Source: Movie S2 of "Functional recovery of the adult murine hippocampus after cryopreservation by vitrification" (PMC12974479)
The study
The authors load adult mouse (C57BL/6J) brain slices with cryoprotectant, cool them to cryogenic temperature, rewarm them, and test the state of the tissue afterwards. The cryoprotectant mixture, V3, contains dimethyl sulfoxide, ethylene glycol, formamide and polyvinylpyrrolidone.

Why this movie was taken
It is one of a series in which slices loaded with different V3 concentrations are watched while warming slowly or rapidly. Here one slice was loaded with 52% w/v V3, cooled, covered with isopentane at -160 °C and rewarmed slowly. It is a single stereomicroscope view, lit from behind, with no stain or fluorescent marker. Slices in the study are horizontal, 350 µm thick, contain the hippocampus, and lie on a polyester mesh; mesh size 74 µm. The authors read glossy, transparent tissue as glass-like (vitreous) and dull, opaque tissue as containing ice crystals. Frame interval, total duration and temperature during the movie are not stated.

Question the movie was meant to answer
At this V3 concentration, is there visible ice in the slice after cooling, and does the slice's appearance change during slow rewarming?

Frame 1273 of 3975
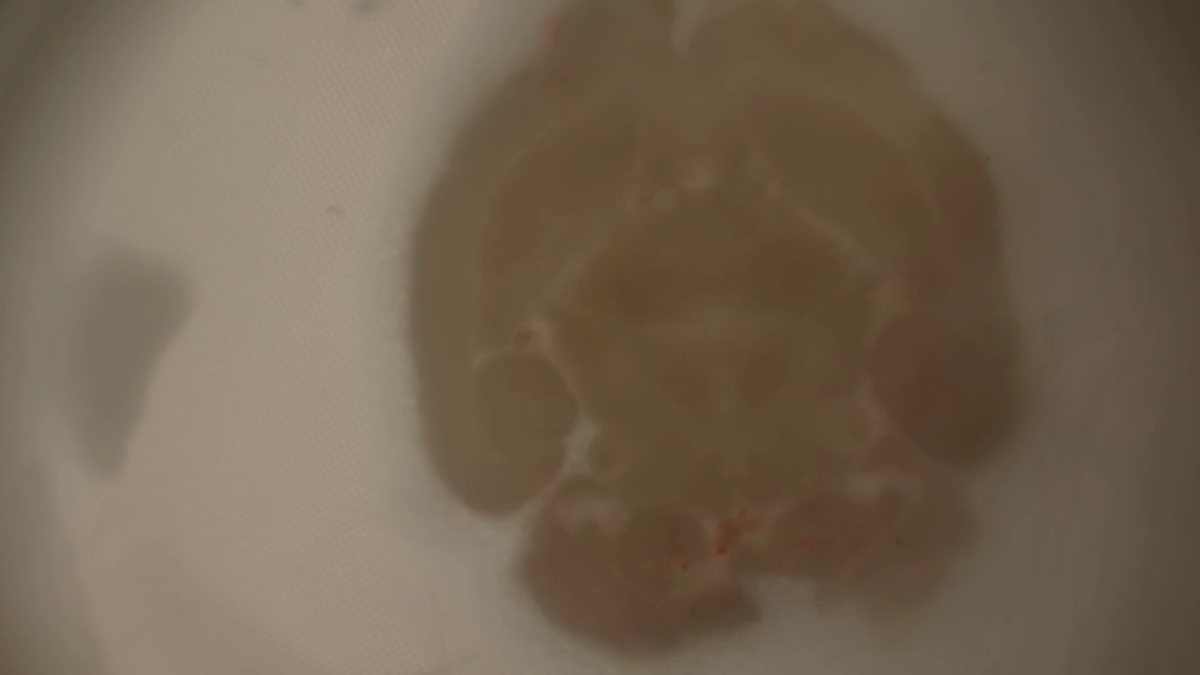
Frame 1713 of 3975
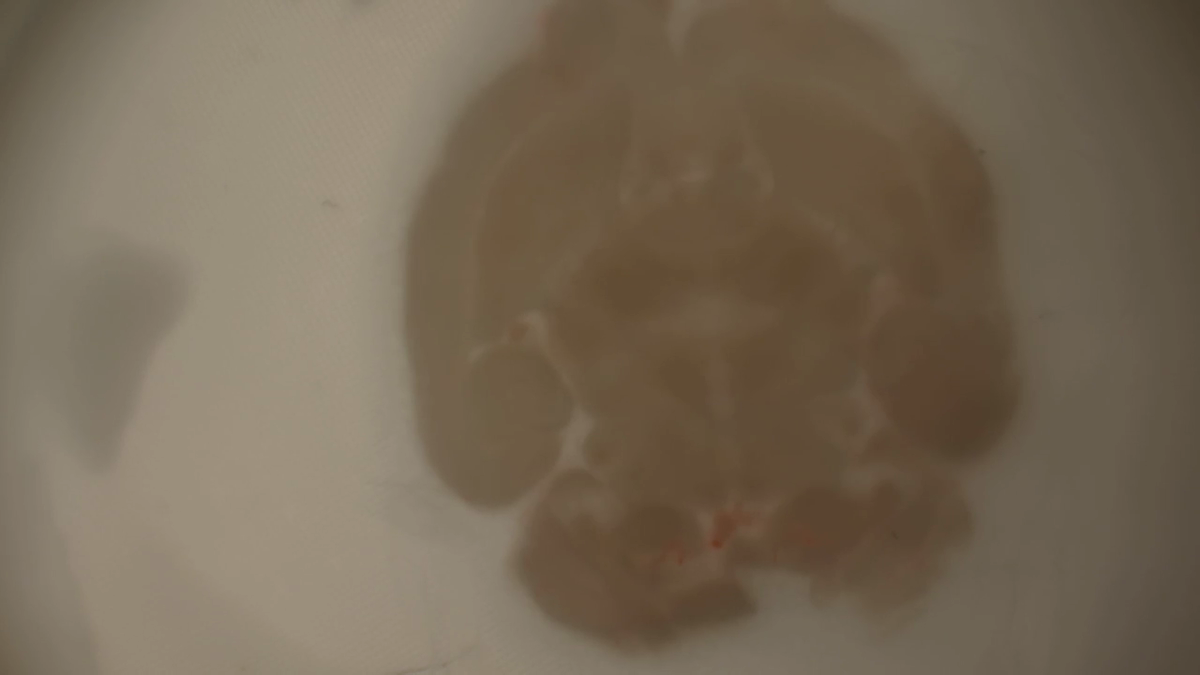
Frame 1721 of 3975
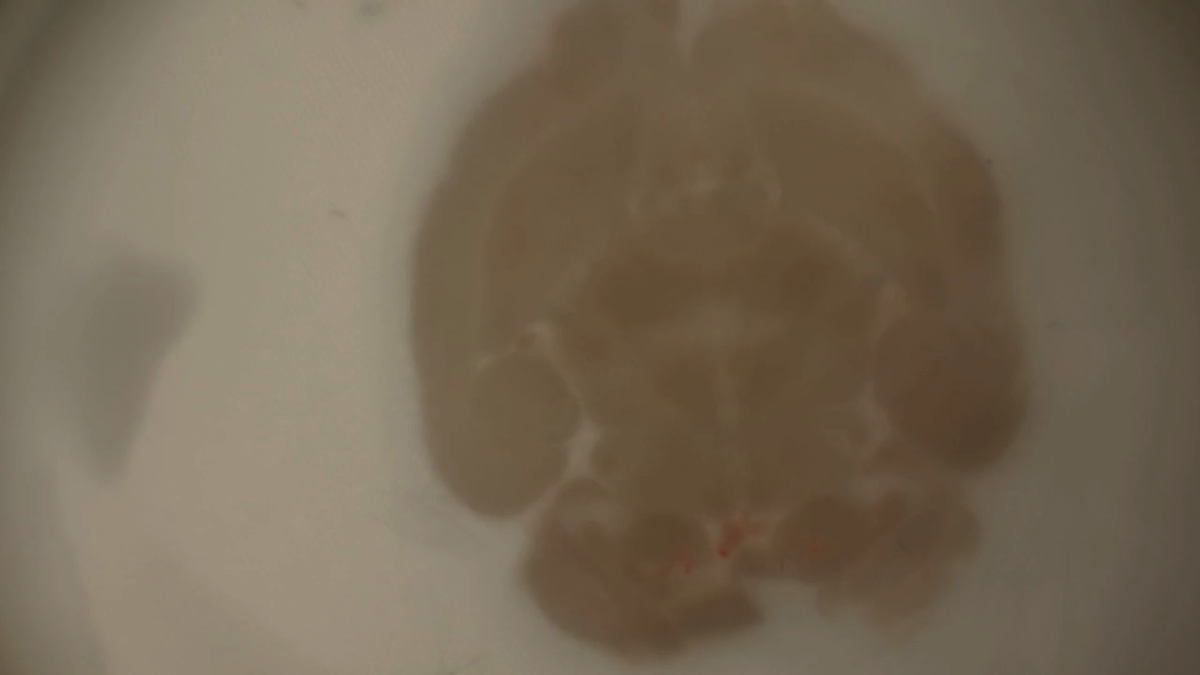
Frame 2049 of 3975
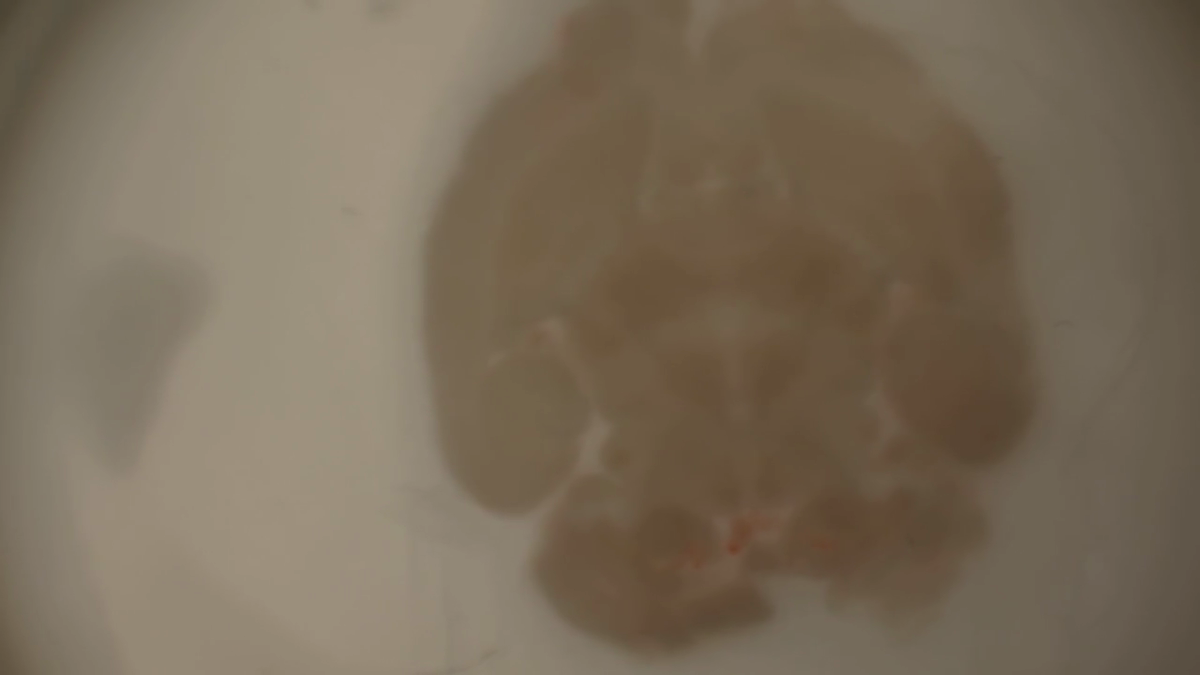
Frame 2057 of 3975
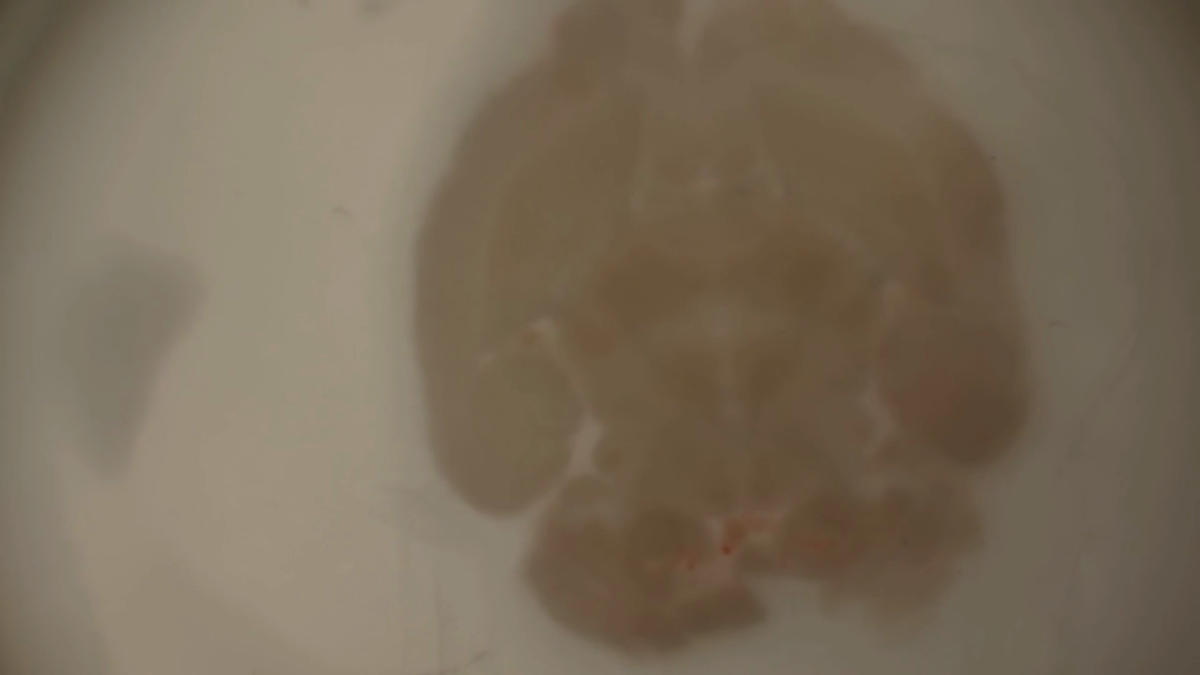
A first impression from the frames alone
Clearing has a long slow phase and then a short fast phase, so coarsening may precede most of the melting. Seen (with values from the notes): cortex recovers slowly from 61% to about 76% of field light over roughly 1400 frames, then rises to 88% within about 450 frames, mostly late. The notes call all of it melting. Known: fine ice can recrystallise into fewer, larger crystals during slow warming, and for crystals larger than the wavelength this lowers scattering without losing ice. Inference: the slow phase may include damaging recrystallisation, so lighter tissue may not mean less ice. Gradual melting in a concentrated solution, or uneven warming, is the rival.

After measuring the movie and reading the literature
Frozen brain slice clears slowly, then faster
One frozen mouse brain slice cleared slowly and then faster as it warmed, but part of the change also appears outside the slice, and the movie cannot tell whether early clearing was ice crystals merging, an effect already known in cryoprotectant solutions, or simply melting.

The tests that would decide between coarsening and melting (temperature in the slice, ice fraction, crystal size) cannot be made from these movies, and the one optical test I could make failed its control.

What is seen is narrower. In one slice loaded with 52% V3, clearing takes about 2000 frames after the darkest point. Left cortex goes from 0.615 of field light at frame 1275 to 0.762 at 2682 and 0.894 at 3291, as the first reader found. The left field itself dims by about 9% during the fast phase, which exaggerates the contrast; in raw grey levels several regions scarcely accelerate. In optical density 8 of 8 regions bend near frames 2675-2871 with slope ratios of 1.6-2.9, and 2 of 2 left-edge positions measured against adjacent bath bend by 3.5-4.5. So the bend is real on the left side. But 4 of 4 areas outside the slice bend at about the same time, the right edges give no clean bend, and clearing lags on the right.

Three of five other movies accelerate too. Only S3 is clearly two-phase, and most of its opacity is still there at the bend; S5 and S1 bend weakly by local edge. The 0% slice in S12 decelerates.

Coarsening should flatten the colour of the opacity. It does in 7 of 7 regions of S2 and 3 of 3 of S5 by field reference. However, 3 of 3 areas outside the S2 slice show the same change, one S5 edge shows none, and S3 is mixed. Lighting or camera colour, or ice in an outside film, could produce this. An illustrative melting model gives acceleration of 1.2-1.5 fold, enough for S1 and S5 edges but not for S2 or S3, though its temperature course is assumed. I put coarsening as a material contributor in S2 at 0.45, and as the main cause at 0.15.

The paper shows opacity and return of transparency over about 2 minutes (Figs. S3 and S4); neither the figures opened nor keyword searches gave a clearing curve or coarsening. The principle is published: in vitrified DMSO solutions recrystallising ice becomes transparent before melting, and in densely nucleated samples the two could not be separated (PMC11008235). Oocyte diffraction found only modest grain growth, at faster warming (PMC11142364). What is left is a possible brain-slice case of a known effect. A thermocouple with diffraction, or a hold during the slow phase, would decide it.

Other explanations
1. Gradual equilibrium melting alone: about 0.35 as main cause. For: OD falls continuously; S1 is near linear; an illustrative liquidus through -40.8 C at 65% V3 with Newtonian warming gives late/early rate ratios of 1.2-1.5 with 54-61% left at half time, close to S1 and S5 local edges (1.3-1.7). Against: below S2 (1.6-2.9 field, 3.5-4.5 local edge) and S3. Temperature course and liquidus are assumed.

2. Illumination, frost or frozen film outside the slice, plus choice of reference: shown to contribute; about 0.15 as the main cause of the S2 two-phase look. For: field dimming, 4 of 4 outside areas bend, 3 of 3 show the colour change. Against: the left edge against adjacent bath still bends in 2 of 2 positions, and anatomical contrast emerges late.

3. Uneven warming or a change of heating rate: about 0.3 as a contributor. For: left-to-right lag and a shared hinge. Against: the bend is present in small regions. The phantom's rewarming slows with time (Fig. S6C), which would not speed clearing, but that is another setup.

Contributions can overlap, so these do not sum to 1.

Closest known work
Nearest: PMC11008235 (opened), vitrified DMSO solutions on a cryostage. Ice darkens the sample; 'as ice crystals recrystallize, they become transparent, increasing light transmission'; minimum transmission marks the time before recrystallisation dominates; recrystallisation and melting follow by -40 C. Same: optical sequence and the inference. Differs: solution, controlled temperature, no tissue, no V3. It says that in densely nucleated samples recrystallisation and melting could not be distinguished. Left as new: only the slow-then-faster clearing curve in V3-loaded brain slices, cause untested.

PMC11142364 (opened): X-ray diffraction of warming bovine oocytes. Most free water crystallises on warming; grain growth by recrystallisation modest, at much faster warming; optical darkness neither sensitive nor quantitative.

PMC4376522 (opened): neutron scattering of ice formed on warming a cryoprotectant mixture; no optical clearing.

PMC10267142, PMC4621610, PMC12821208: search results only.

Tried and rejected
Colour as evidence specific to tissue: rejected after the outside-slice control showed the same change. Left field as only reference: rejected because it dims. Right field: rejected because it clears with the slice. Fine texture as grain detector: responds where mesh emerges (right upper bath 0.5 to 3.8) but cannot see micrometre grains. S12 0% slice as pure-ice control: already clearing at frame 1 and no temperature, so its clearing cannot be assigned to coarsening. First decoding run printed nothing; repeated with a lighter script. Not opened: movies S4, S6, S8-S11 (limit of five).

